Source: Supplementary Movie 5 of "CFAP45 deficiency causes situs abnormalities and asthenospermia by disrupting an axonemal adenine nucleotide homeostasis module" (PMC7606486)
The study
The authors study CFAP45, a protein of the axoneme (the microtubule core of motile cilia and sperm flagella), in patients, in CRISPR/Cas9 mice lacking Cfap45 exon 3, and in planarians. They ask what it does in ciliary and flagellar beating.

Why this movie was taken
It shows live sperm from a heterozygous Cfap45 +/- male, the littermate control for a companion movie of Cfap45 -/- sperm. Sperm were squeezed from the cauda epididymis into warm HTF medium, capacitated at 37 °C in 5% CO2 (conditions meant to induce hyperactivation), diluted and viewed in a counting chamber on a 37 °C stage. Single greyscale panel, transmitted light, no fluorescent marker. The high-speed camera recorded at 200 frames per second and the movie plays at 30; 150 frames would be about 0.75 s of real time if none were dropped (not stated). A 20x lens was used for velocity and 40x for flagella; which applies here is not stated. No clock or scale bar is visible.

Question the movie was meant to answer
How do the flagella of control sperm beat, and how do the sperm move?

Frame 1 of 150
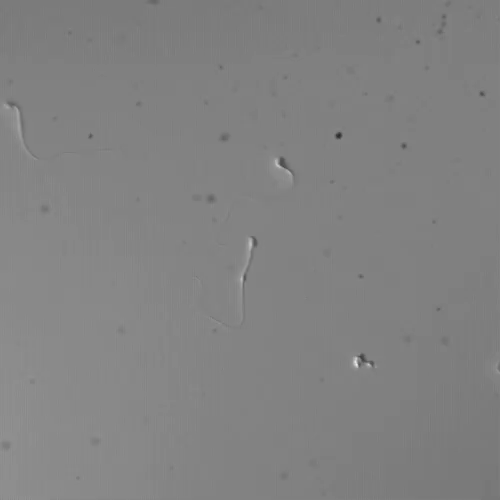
Each cell here is a mouse sperm, a hooked head driven by one long flagellum. Its axoneme has nine microtubule doublets around a central pair, and ATP-powered dynein arms slide neighbouring doublets past each other. Because the doublets are anchored at the base and cross-linked, sliding becomes bending, and alternating dynein activity between opposite sides makes bends that normally travel tailward and push the cell forward. The mitochondria-wrapped midpiece and the glycolytic principal piece supply ATP; in capacitated sperm, Ca2+ entry and cAMP/PKA signalling can switch the beat to deep, asymmetric hyperactivated bending. CFAP45 belongs to this axoneme. The male has one intact Cfap45 copy, and although each sperm is haploid, spermatids are generally thought to share gene products through cytoplasmic bridges (PMC6032774), so these cells set the reference for how well the flagellum bends and propels without complete loss.

Three sperm are clearly visible, and their flagella hold different curves. The lower central cell has a nearly straight proximal flagellum, then a sharp distal turn that folds the tail back; a small swelling about a fifth to a quarter of the way along is probably a cytoplasmic droplet, which in mouse epididymal sperm commonly sits at the midpiece-principal piece junction (PMC3796460). The sperm at the left edge is angled sharply near its neck and curves the opposite way farther down, while the upper central flagellum arcs and fades, probably leaving the focal plane. These shapes fit active bending, but one still cannot separate a beat from a fixed bend, or show progress or hyperactivation.

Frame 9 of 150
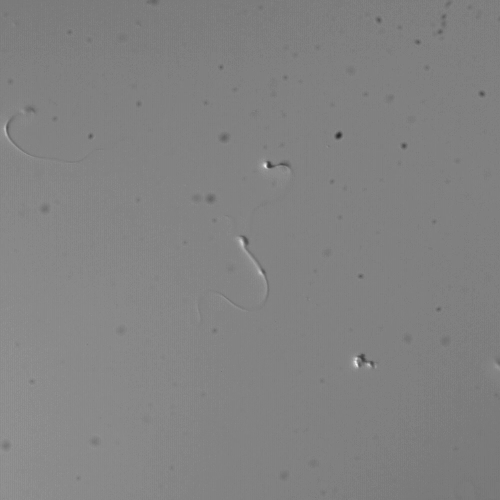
The axonemes are beating: bends arise near the head and travel tailward, so frame 1's curves were phases of a beat, not fixed shapes. In the lower central sperm, a new bend forms across the midpiece, then passes beyond the probable droplet as the flagellum behind the head straightens. The older distal turn runs toward the tip, followed by an opposite bend. That sequence fits dynein-driven sliding switching sides and spreading along the doublets.

The left sperm's proximal flagellum reverses curvature completely, from its neck angle to a deep C, swinging the head around. The upper central sperm pivots its head as its proximal bend changes; its faint tail reaches the lower cell's head.

In roughly 40 ms, if no frames were dropped, the heads mainly swing in reaction to the beat. Net progress and sustained asymmetry, needed to call hyperactivation, remain unresolved, but sperm from a male with one intact Cfap45 copy evidently start, propagate and reverse bends.

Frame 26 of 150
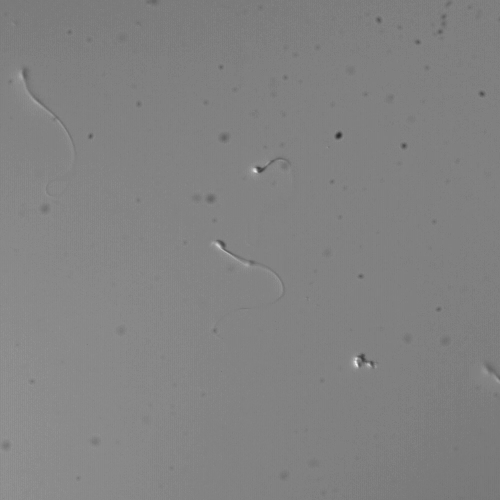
The axonemes now repeat their beat, which makes cycle timing readable. In the lower central sperm, the midpiece straightens and bends only slightly the opposite way. A deep bend then rebuilds on the original side and passes the probable droplet, so by about frame 23 the cell is near its frame 9 phase. That is roughly 70 ms per cycle, or about 14 Hz if no frames were dropped. The strong bend and weak reverse bend suggest dynein sliding is favoured on one side, and the cell turns as its head shifts. This could be Ca2+-driven hyperactivation, but too few cycles are seen to call it.

The left sperm instead bends deeply both ways: its C-shaped bend moves tailward, an opposite bend follows, and the head ends clearly farther forward, with its distal tail curled. The upper sperm's midpiece keeps its arch while its faint tail moves and its head shifts little. A fourth sperm swings its head into view at the right edge.

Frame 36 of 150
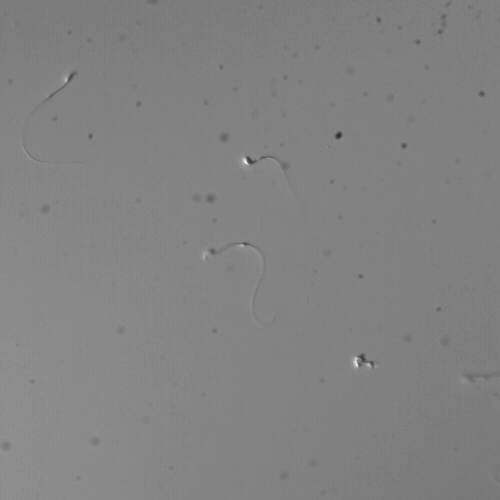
The axonemes complete another round of bending, and the lower central sperm repeats its one-sided pattern. Its old deep bend runs off toward the tip while the midpiece straightens and reverses only slightly. From about frame 31, dynein sliding rebuilds a strong arch on the same side as before, and by frame 36 this arch is passing the probable droplet, with an opposite bend near the tip. This timing fits the earlier estimate of roughly 14 Hz. The head pivots but gains little ground, so the asymmetry probably turns the cell.

The left sperm reverses fully instead: a new C-bend starts behind its head and sweeps into the principal piece as the opposite bend leaves the tip, swinging the head a large fraction of a flagellum length. That resembles hyperactivated whipping, though one swing cannot establish it.

The upper sperm keeps its same-sided midpiece arch as its distal tail unfolds and its head shifts modestly. The fourth sperm bends and restraightens near its head, moving farther into view.

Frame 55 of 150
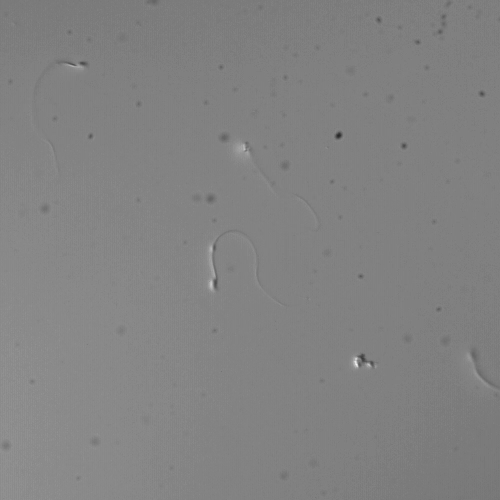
The axonemes keep cycling, and the lower central sperm deepens its bend on the favoured side. Its midpiece straightens and passes through a weak reverse bend, then dynein sliding rebuilds the arch. The arch is again near the probable droplet by about frame 49, and the cycle comes to some 65–85 ms, or 12–15 Hz if no frames were dropped, depending on which part of the bend is timed. It then folds into a U, leaving the head nearly parallel to the principal piece. Deep, one-sided bending with little progress resembles hyperactivation and strengthens that reading, though neither Ca2+ nor swimming path is measured.

The left sperm again bends strongly both ways, hooking its head over and swinging it back, but takes longer, probably near 10 Hz or below. The fourth sperm regains its frame 36 posture near frame 51, about 75 ms later, so its rhythm resembles the lower cell's.

The upper sperm's arch was not fixed: it straightens by about frame 45. Its head and part of its flagellum then blur while the distal tail sharpens, suggesting it tilts or rolls out of plane.

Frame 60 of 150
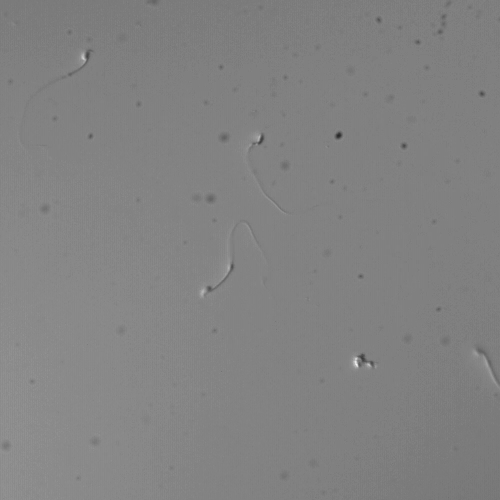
The dyneins favouring the opposite side now take over at the base of the flagella, while the earlier bends continue tailward. In the lower central sperm, the midpiece passes from nearly straight into a clear reverse bend, carrying the probable droplet sideways and swinging the head back. The deep arch moves down the principal piece and tightens. This reverse bend is more than the slight one noted before, so the asymmetry is a bias rather than a block. By frame 60 the arch has not begun rebuilding at the droplet, so this cycle probably outlasts the earlier 65 ms, perhaps because the bend is deeper.

The left sperm forms an S as a new bend starts behind its head and its C-bend reaches the distal tail. The fourth sperm also reverses its curvature near the head.

The upper sperm's head returns to focus as its distal tail fades and reverses curvature, supporting an out-of-plane tilt or roll.

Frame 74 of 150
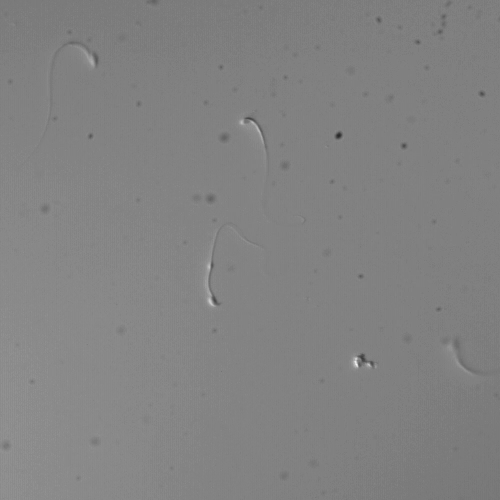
Dynein sliding switches sides fully in three of the four flagella. In the upper central sperm, the old midpiece bend moves away from the head until frame 69, then an opposite arch forms behind the head by frame 72, whipping the head over and ahead of its frame 60 position. The tailward shift favours true bend reversal, though some roll may contribute, and it shows this cell is not restricted to one side.

The lower central sperm rebuilds its favoured arch at the droplet around frames 65–67, 80–90 ms after frame 49, confirming a slower cycle, about 11–12 Hz if no frames were dropped. The midpiece then straightens, but without the earlier clear reverse bend, and curves back toward the favoured side by frame 74, so reverse-bend strength varies between beats.

The left sperm swings its head from one hook to the opposite one in about 45 ms. The fourth also reverses curvature as its head advances but blurs, probably tilting. The deep bending leaves hyperactivation possible, though beats this fast are unlike the roughly 4 Hz reported for hyperactivated mouse sperm in one study (PMC4354980); swimming paths remain too short to judge.

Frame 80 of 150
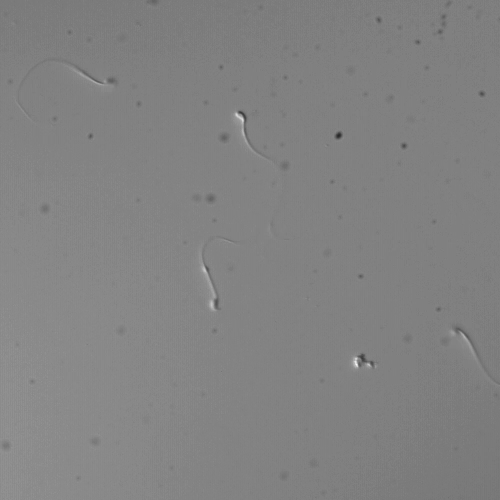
Successive bends now follow one another down the flagella, as expected when the active set of dyneins alternates behind each travelling bend. In the upper central sperm, the arch formed around frame 72 moves toward the tail while the midpiece straightens, and by frames 79–80 an opposite bend replaces it. Because both bends lie along one flagellum, this supports true reversal over roll alone. The switch took about 35–40 ms if no frames were dropped, consistent with roughly 13 Hz.

The lower central sperm's slight midpiece curve at frame 74 proves to be the start of its next favoured bend. It is at the droplet by about frame 76 and deepens just beyond it by frames 79–80, as the older arch fades distally. This bend follows the last by only about 45–55 ms, so with almost no reverse bend in between, the beat came early. Its head hardly advances.

The left sperm's arch moves off its midpiece, swinging the head outward and forward, while the fourth reverses curvature behind its head as it returns to focus. The axoneme clearly sustains alternation, but net swimming remains unresolved.

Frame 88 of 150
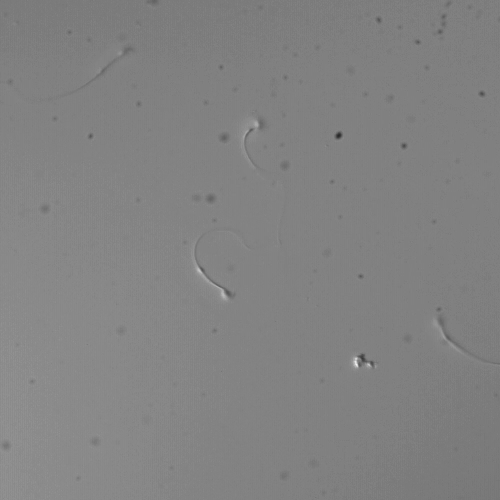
The axonemes run two beat patterns side by side: full alternation in the left and fourth sperm, and repeated bending to one side in the lower central one. In that cell, the midpiece is nearly straight at frames 80–83, with only a trace of reverse curvature, then enters another bend on the favoured side about 55 ms after the last, if no frames were dropped. This bend joins the older arch beyond the probable droplet, so most of the flagellum forms one large C by frames 87–88, with a weak opposite curve near the tip. The opposing dyneins probably acted only weakly at the base this time. The head turns toward the concave side without clear progress.

The left sperm starts an opposite bend behind its head by frame 83. It reaches mid-flagellum by frame 88, about 25 ms later, as the head swings outward and farther forward. The fourth reverses its proximal curvature over frames 84–88.

The upper central sperm deepens its new bend into a hook, then its head blurs, again suggesting a tilt or roll. Cells in one capacitated sample need not share one pattern: in other work, epididymal mouse sperm split about evenly between bending toward and away from the head hook (PMC4440731).

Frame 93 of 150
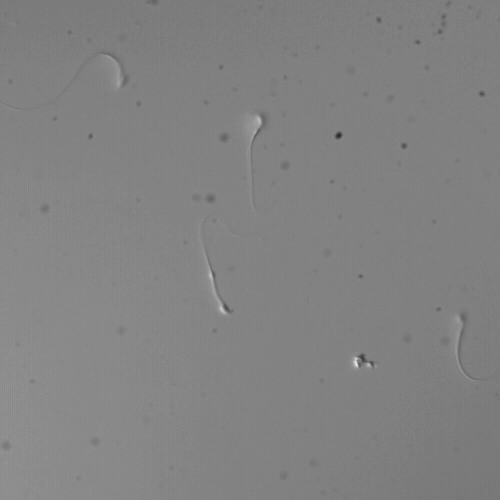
The bases of the flagella switch sides again while the earlier bends keep moving tailward. In the lower central sperm, a brief reverse bend forms between head and droplet at frames 90–91, swinging the head back. By frame 93 the midpiece is nearly straight, with a slight curve returning toward the favoured side. The near-absence of a reverse bend in the previous beat was therefore beat-to-beat variation: opposing dynein sliding is weaker in this cell, not absent. Its broad C retreats distally and tightens into a hook as the opposite curve runs off toward the tip.

The left sperm goes from nearly straight behind the head to a deep hook in about 20–25 ms, if no frames were dropped, and the older bend in its distal tail completes an S. The fourth sperm deepens its arch down the principal piece, swinging its head toward the concave side.

The upper sperm's proximal bend unfolds as its head stays blurred and its distal tail vanishes, so tilt probably contributes. Net progress is still unclear.

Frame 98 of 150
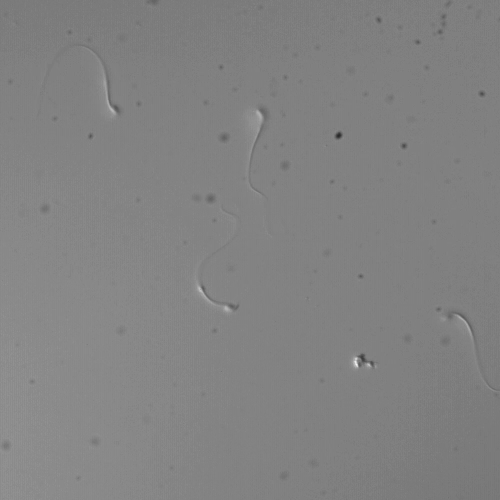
Dynein sliding restarts at the base of the flagella while the previous bends run out distally. In the lower central sperm, the slight curve of frame 93 grows within about 25 ms, if no frames were dropped, into a deep arch on the favoured side, centred on the probable droplet. An opposite bend follows it down the principal piece, and the old hook survives only near the tip. The flagellum thus carries three alternating bends, so its bias does not stop opposite bends from spreading distally. Its head turns with little advance.

The left sperm's hook travels off the midpiece and broadens into an arch, drawing the distal tail inward and swinging the head. Its neck already angles the opposite way by frame 98. The fourth sperm reverses its curvature behind the head as its older bend moves tailward.

The upper sperm's bend moves into the principal piece and sharpens. Its distal tail returns to focus while the head stays blurred, suggesting three-dimensional bending or roll rather than a simple fixed tilt.

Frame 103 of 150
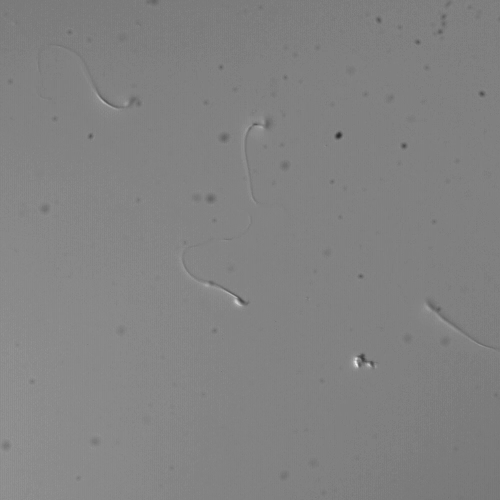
The axonemes carry existing bends tailward while dyneins at the base start the next ones. In the lower central sperm, the favoured arch leaves the probable droplet for the principal piece. The midpiece straightens behind it, with at most a hint of reverse curvature by frame 103. The opposite bend ahead of it moves toward the tip as the old hook runs off the end. Over about 25 ms, if no frames were dropped, the cell mostly pivots.

The left sperm's neck angle grows smoothly into a broad reverse bend, completing an S with the older arch and carrying the head outward and forward. The fourth sperm's proximal arch opens fastest around frames 99–101, then curves slightly the other way, swinging head and tail in opposite senses.

The upper sperm forms a sharp hook behind its head from about frame 102, on the same side as its older distal bend. The stretch between them is still nearly straight, so these frames do not yet show whether an opposite bend separates the two, and the partly blurred head leaves roll possible.

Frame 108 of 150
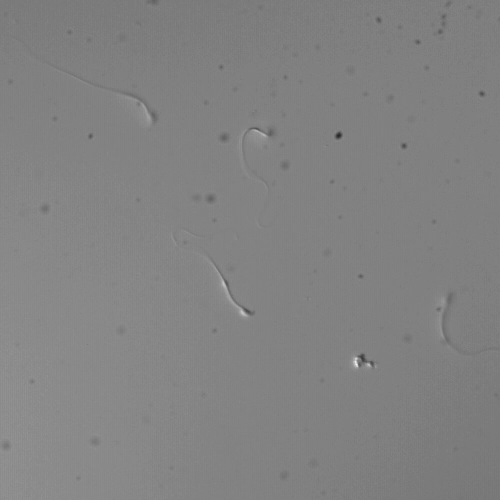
New basal bends arise on the side opposite the ones just launched, which keeps curvature alternating along each flagellum. The left sperm shows this most sharply. Its broad bend flattens to nearly straight by about frame 106 as the older distal arch unfolds, then a deep bend forms behind the neck within about 10 ms, if no frames were dropped, carrying the head across and forward. About 45 ms separates this neck reversal from the opposite one at frame 98; if that is half a cycle, the beat runs at roughly 11 Hz.

The lower central sperm's hint of reverse curvature becomes a real but shallow bend that passes the probable droplet. A favoured bend restarts behind it by frames 107–108, while the old arch tightens distally. The fourth sperm deepens its new curve into a C, swinging its head toward the concave side.

In the upper sperm, an opposite bend emerges between its two same-sided bends from about frame 104–105 and grows as it moves tailward, so this beat does alternate. It may be weak dynein sliding growing as it travels, or partly elastic recoil.

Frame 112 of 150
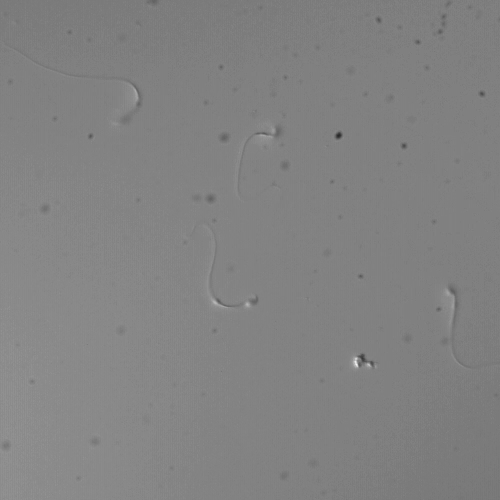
Dynein sliding at the midpiece now drives the bends launched just before to full depth, about 20 ms later if no frames were dropped. In the lower central sperm, the restarted favoured bend deepens steadily into an arch centred on the probable droplet, turning the head while the opposite bend moves down the principal piece and the old hook runs off the tip. This is close to its frame 98 posture, giving roughly 70 ms per cycle, or 14 Hz, again with little advance.

The left sperm's neck bend becomes a hook that swings the head toward the concave side as its distal tail takes a shallow opposite curve; the blurring head probably leaves the focal plane. In the fourth sperm, the C-bend moves tailward, leaving a nearly straight midpiece with slight reverse curvature.

The upper sperm's hook spreads into a long C, and the opposite bend ahead of it shifts toward the tip. That continued travel favours a propagated bend over simple elastic recoil.

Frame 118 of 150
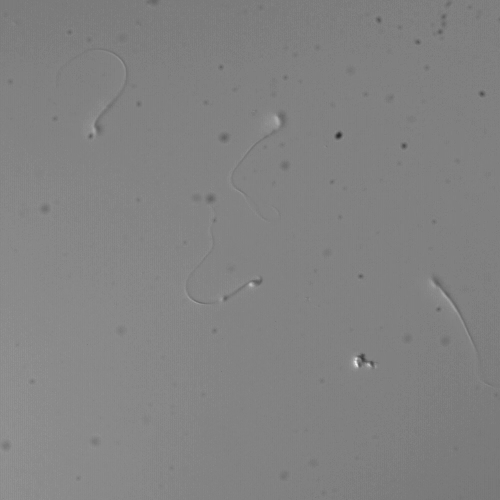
The axonemes pass their bends from the midpiece into the principal piece, and the basal region straightens or begins to reverse behind them. In the lower central sperm, the favoured arch leaves the probable droplet within about 30 ms, if no frames were dropped. The midpiece becomes nearly straight, swinging the head back, and the old hook unwinds at the tip.

The left sperm's hook travels to mid-flagellum and broadens into a large C that draws in the distal tail. As its head returns to focus, its neck angles the opposite way, as at frame 98; that 100 ms gap supports roughly 10 Hz.

The fourth sperm's slight reverse curvature deepens near the head by frame 115, then spreads tailward as a shallow arch while the head moves forward.

In the upper sperm, the long C separates into two same-sided bends with a weak opposite curve between them, much as near frame 105. This recurrence suggests weak opposing dynein sliding rather than a one-off recoil, though its tail is faint.

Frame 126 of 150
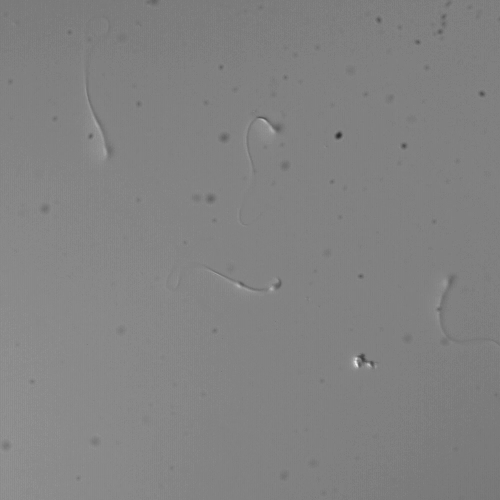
The opposing dyneins now get a fuller turn in the lower central sperm. Its midpiece swings through straight, and by frames 122–123 a clear reverse bend peaks at the probable droplet. This bend enters the principal piece by frame 126, while a favoured bend restarts behind the head and the old arch folds into a narrow distal hook. About 90 ms separates this restart from the one near frames 107–108, or 11 Hz if no frames were dropped. As near frame 60, a strong reverse bend accompanies a long cycle, perhaps because the second sliding phase takes extra time. The head moves slightly forward, but swing could explain it.

The left sperm's neck angle becomes a hook, then opens into a nearly straight flagellum as the distal arch tightens into a loop and the head shifts forward. The fourth sperm replaces its shallow reverse arch with a deep opposite bend.

The upper sperm forms another sharp hook behind its head from frame 123, on the same side as near frame 102, suggesting roughly 10 Hz and a persistent bias.

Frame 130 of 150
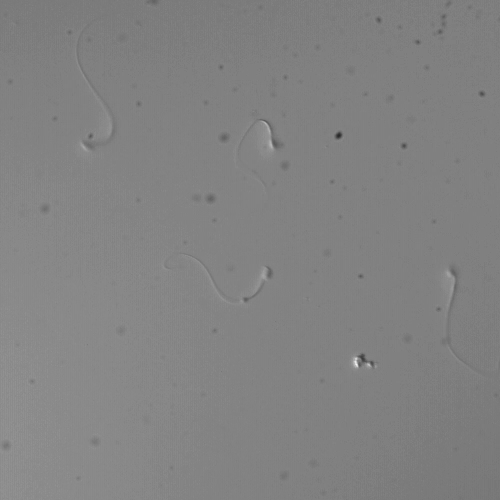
The midpiece dyneins drive the newest bends to full depth while the older ones run off distally. In the lower central sperm, the favoured bend that restarted at frame 126 grows smoothly into an arch at the probable droplet, turning the head. The strong reverse bend continues down the principal piece, and the narrow distal hook unwinds to a small curl. The cell is now close to its frame 112 posture, about 90 ms later if no frames were dropped, which confirms the slower 11 Hz cycle.

The left sperm goes from nearly straight to a deep hook within 20 ms, sweeping its head toward the concave side while its distal loop opens to complete an S. This repeats the hooks near frames 93 and 112, at roughly 11 Hz.

The upper sperm's hook moves off the head region, and the opposite curve ahead of it strengthens as it travels, which favours active sliding over recoil. The fourth sperm's arch leaves its midpiece, which straightens.

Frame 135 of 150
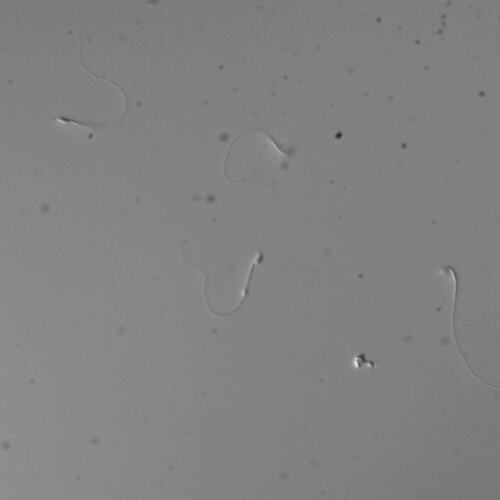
Dyneins at the base finish one bend and release it, so the midpieces straighten while the bends travel on through the principal pieces. In the lower central sperm, the favoured arch leaves the probable droplet by frames 133–134 and becomes a U. The midpiece behind it is nearly straight, swinging the head back. The reverse bend ahead sharpens as it moves distally, and the terminal curl unwinds before a small opposite bend shows near the tip. This matches the frame 118 phase about 85 ms earlier, fitting the slower cycle if no frames were dropped.

The left sperm's hook moves off its midpiece, carrying the head outward and forward into focus. The fourth sperm starts an opposite bend at its neck as its older C opens.

The upper sperm's hook spreads into a long C while the next same-sided bend tightens distally. The opposite curve is now evident only near the tip, so the earlier case for active opposing sliding is less secure here; the blurred head leaves tilt possible.

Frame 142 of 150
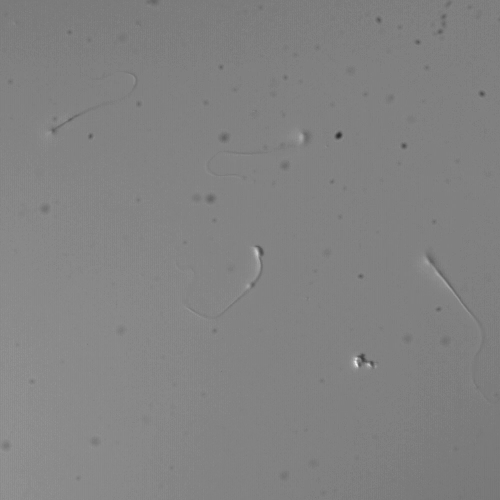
Basal dyneins reverse the bends just released, but how far they do so differs between cells. In the lower central sperm, a clear reverse bend appears between head and probable droplet at frames 137–138, turning the flagellum about as far as the one near frame 60, then flattens. From frame 140 a favoured bend sharpens there while the older arch still occupies the principal piece, a near-straight stretch between them. This restart comes about 70 ms after frame 126, or 14 Hz if no frames were dropped, so a full reversal need not make the cycle long.

The left sperm's neck angles the opposite way by frame 139, about 100 ms after the frame 118 reversal, as its older arch tightens distally. The fourth sperm's neck hook travels tailward and leaves the midpiece straight; its head moves forward, though recoil could explain this.

The upper sperm shows opposite curvature just behind its head at frames 136–137, then a shallow curve by frame 142. This partly restores the case for active opposing sliding, but its head passes through a different focus, so roll may contribute.

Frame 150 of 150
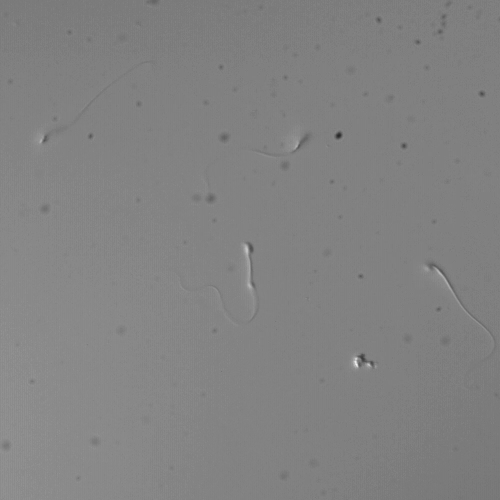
Dynein sliding starts new basal bends as the older ones run tailward, and the axonemes end the record still beating. In the lower central sperm, the favoured arch reaches the probable droplet by frames 145–146, then becomes a U in the principal piece. The midpiece straightens and swings the head back, close to its frame 135 phase about 75 ms earlier (roughly 13 Hz if no frames were dropped).

The left sperm straightens almost fully before a bend forms behind its head, which shifts forward. The fourth sperm forms a neck hook on the same side as its distal bend, with a shallow opposite curve between. The upper sperm develops a clear bend opposite to its opening distal C, strengthening the case for active reversal despite changing focus.

Overall, these heterozygous sperm sustain bending at roughly 10–15 Hz. Deep, biased beating makes hyperactivation plausible in the lower cell, but net swimming is unmeasured, and CFAP45's contribution requires comparison with Cfap45 -/- sperm.

